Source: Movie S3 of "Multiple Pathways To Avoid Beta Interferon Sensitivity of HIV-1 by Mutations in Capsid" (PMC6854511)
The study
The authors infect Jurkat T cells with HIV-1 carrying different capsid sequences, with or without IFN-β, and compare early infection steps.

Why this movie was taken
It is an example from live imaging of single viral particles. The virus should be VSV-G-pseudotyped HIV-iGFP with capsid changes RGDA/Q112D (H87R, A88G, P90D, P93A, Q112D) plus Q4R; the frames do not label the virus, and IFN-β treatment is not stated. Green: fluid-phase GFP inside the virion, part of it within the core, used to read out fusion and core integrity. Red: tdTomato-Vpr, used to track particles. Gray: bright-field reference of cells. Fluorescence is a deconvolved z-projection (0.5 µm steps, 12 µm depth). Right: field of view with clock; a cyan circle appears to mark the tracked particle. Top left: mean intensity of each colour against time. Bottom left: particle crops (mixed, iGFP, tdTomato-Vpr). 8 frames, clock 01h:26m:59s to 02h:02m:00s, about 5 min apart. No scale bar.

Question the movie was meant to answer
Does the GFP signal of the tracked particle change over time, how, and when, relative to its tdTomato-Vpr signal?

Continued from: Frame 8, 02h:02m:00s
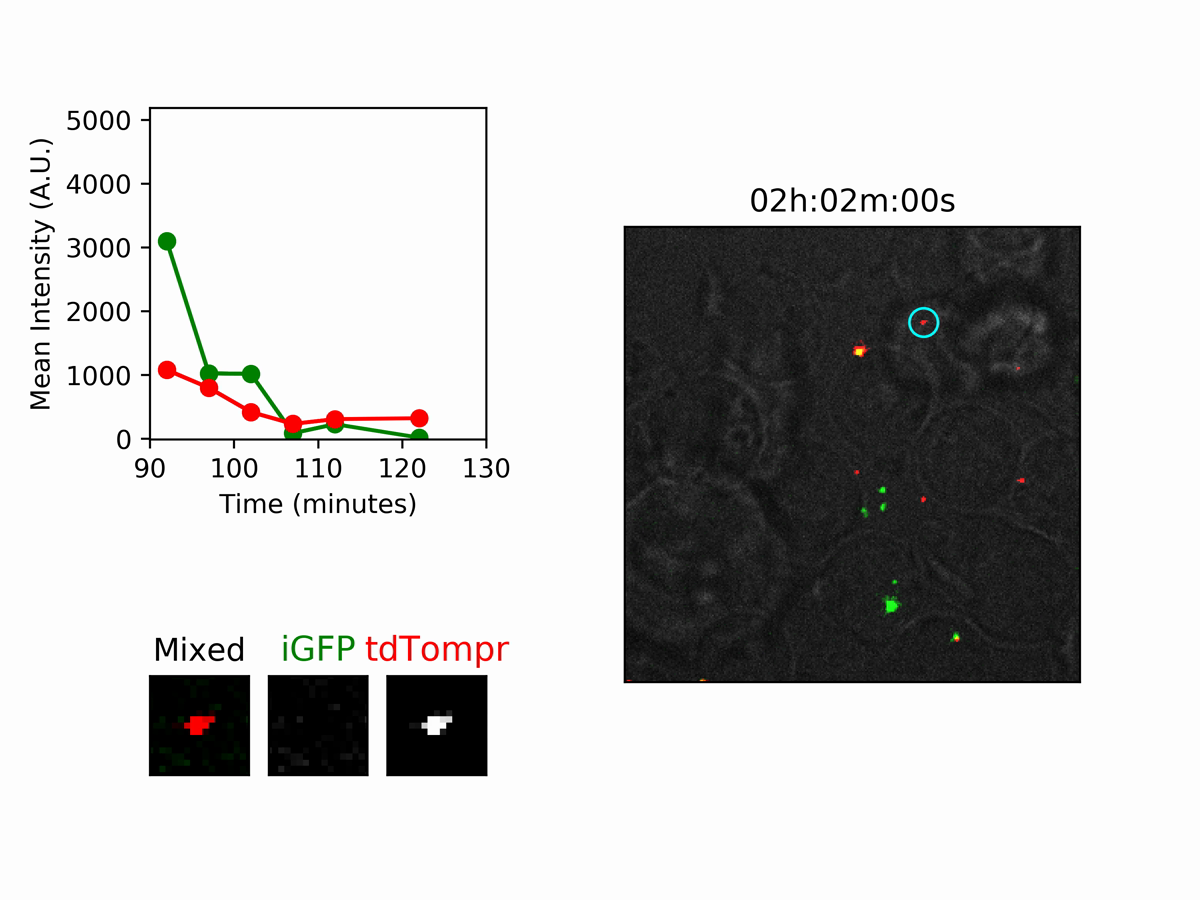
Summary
HIV-1 enters a cell by fusing its envelope with a cell membrane, and its capsid core opens later. From other work, fusion releases the fluid GFP outside the core, and the first capsid breach releases the trapped remainder (PMC5977268). Tracking of one virion associated with a Jurkat cell begins at 92 min, with mean iGFP near 3,100 and tdTomato-Vpr near 1,100. By 97 min it has lost about two-thirds of its iGFP but only a quarter of its Vpr, so fusion is probable. iGFP then holds near 1,000 until 102 min, as expected for GFP in a closed core. By 107 min iGFP is about 100 and no spot remains over Vpr, which fits core opening. In the same interval, however, the tracked position shifts by about a cell diameter, and a GFP-only spot as bright as the lost residual lies nearby in the same cell, fading by 112 min and gone by 117 min. Vpr falls to about 240 by 107 min, then stays near 310–330 to 122 min, except for an untracked gap at 117 min. If it is the same particle, the viral complex keeps some Vpr after opening.

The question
The movie answers this partly. The tracked particle's iGFP does change, in two steps: from about 3,100 to 1,000 between 92 and 97 min, and from about 1,000 to about 100 between 102 and 107 min. tdTomato-Vpr declines gradually through both intervals, then levels off while iGFP stays at background. The trace and crops at 92, 97, 102, 107, 112 and 122 min show this. If the steps are fusion and core opening, they are 5–15 min apart. The first step is fairly secure, because the particle barely moved and another two-marker particle kept its GFP. The second is less so: the plateau has only two points, a particle swap or a displaced GFP pool could explain the loss, and pH was not measured. One particle cannot show an effect of capsid sequence or IFN-β.

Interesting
1. The particle loses half its Vpr (800 to 420, 97–102 min) while iGFP stays flat and a stationary Vpr spot dims by only about 5%; a steady remainder is left later. In other cells, tagged Vpr leaves cores over minutes after fusion whatever the capsid stability, and a rare particle kept about 30% of it (PMC4625717). The same could be happening here, which would favour fusion over acid quenching. Confidence is low to moderate; a departing neighbour or a later swap could mimic it. Faster imaging with a labelled integrase would test it.

2. About a third of the iGFP remains after the first drop, a lot for a small core pool. Background is an unlikely reason, since later readings fall to about 0–230. In the study's companion movie, a particle also drops to roughly a quarter and stays above background for most of an hour before losing the rest. A second particle, incomplete loss or uncleaved Gag could inflate the residual. Confidence is low. Single virions with a pH sensor, with fusion blocked by bafilomycin, would help.

3. A second, untracked particle over another cell carries both markers at 87 min, fades in iGFP through 92 and 97 min, and is matched only by Vpr spots over that cell at 102 min and from 112 min on. It may be another virion losing its GFP while keeping Vpr. Confidence is low to moderate, because it is linked by position only and is not seen at 107 min.

4. One Vpr-only spot and the large GFP clump hold their positions throughout while cells shift around them, and the two-marker cluster does so from 102 min. They are probably stuck to the glass. Confidence is moderate. Unprojected z-stacks or a cell-free well would test this, and glass-bound particles could serve as bleaching controls.

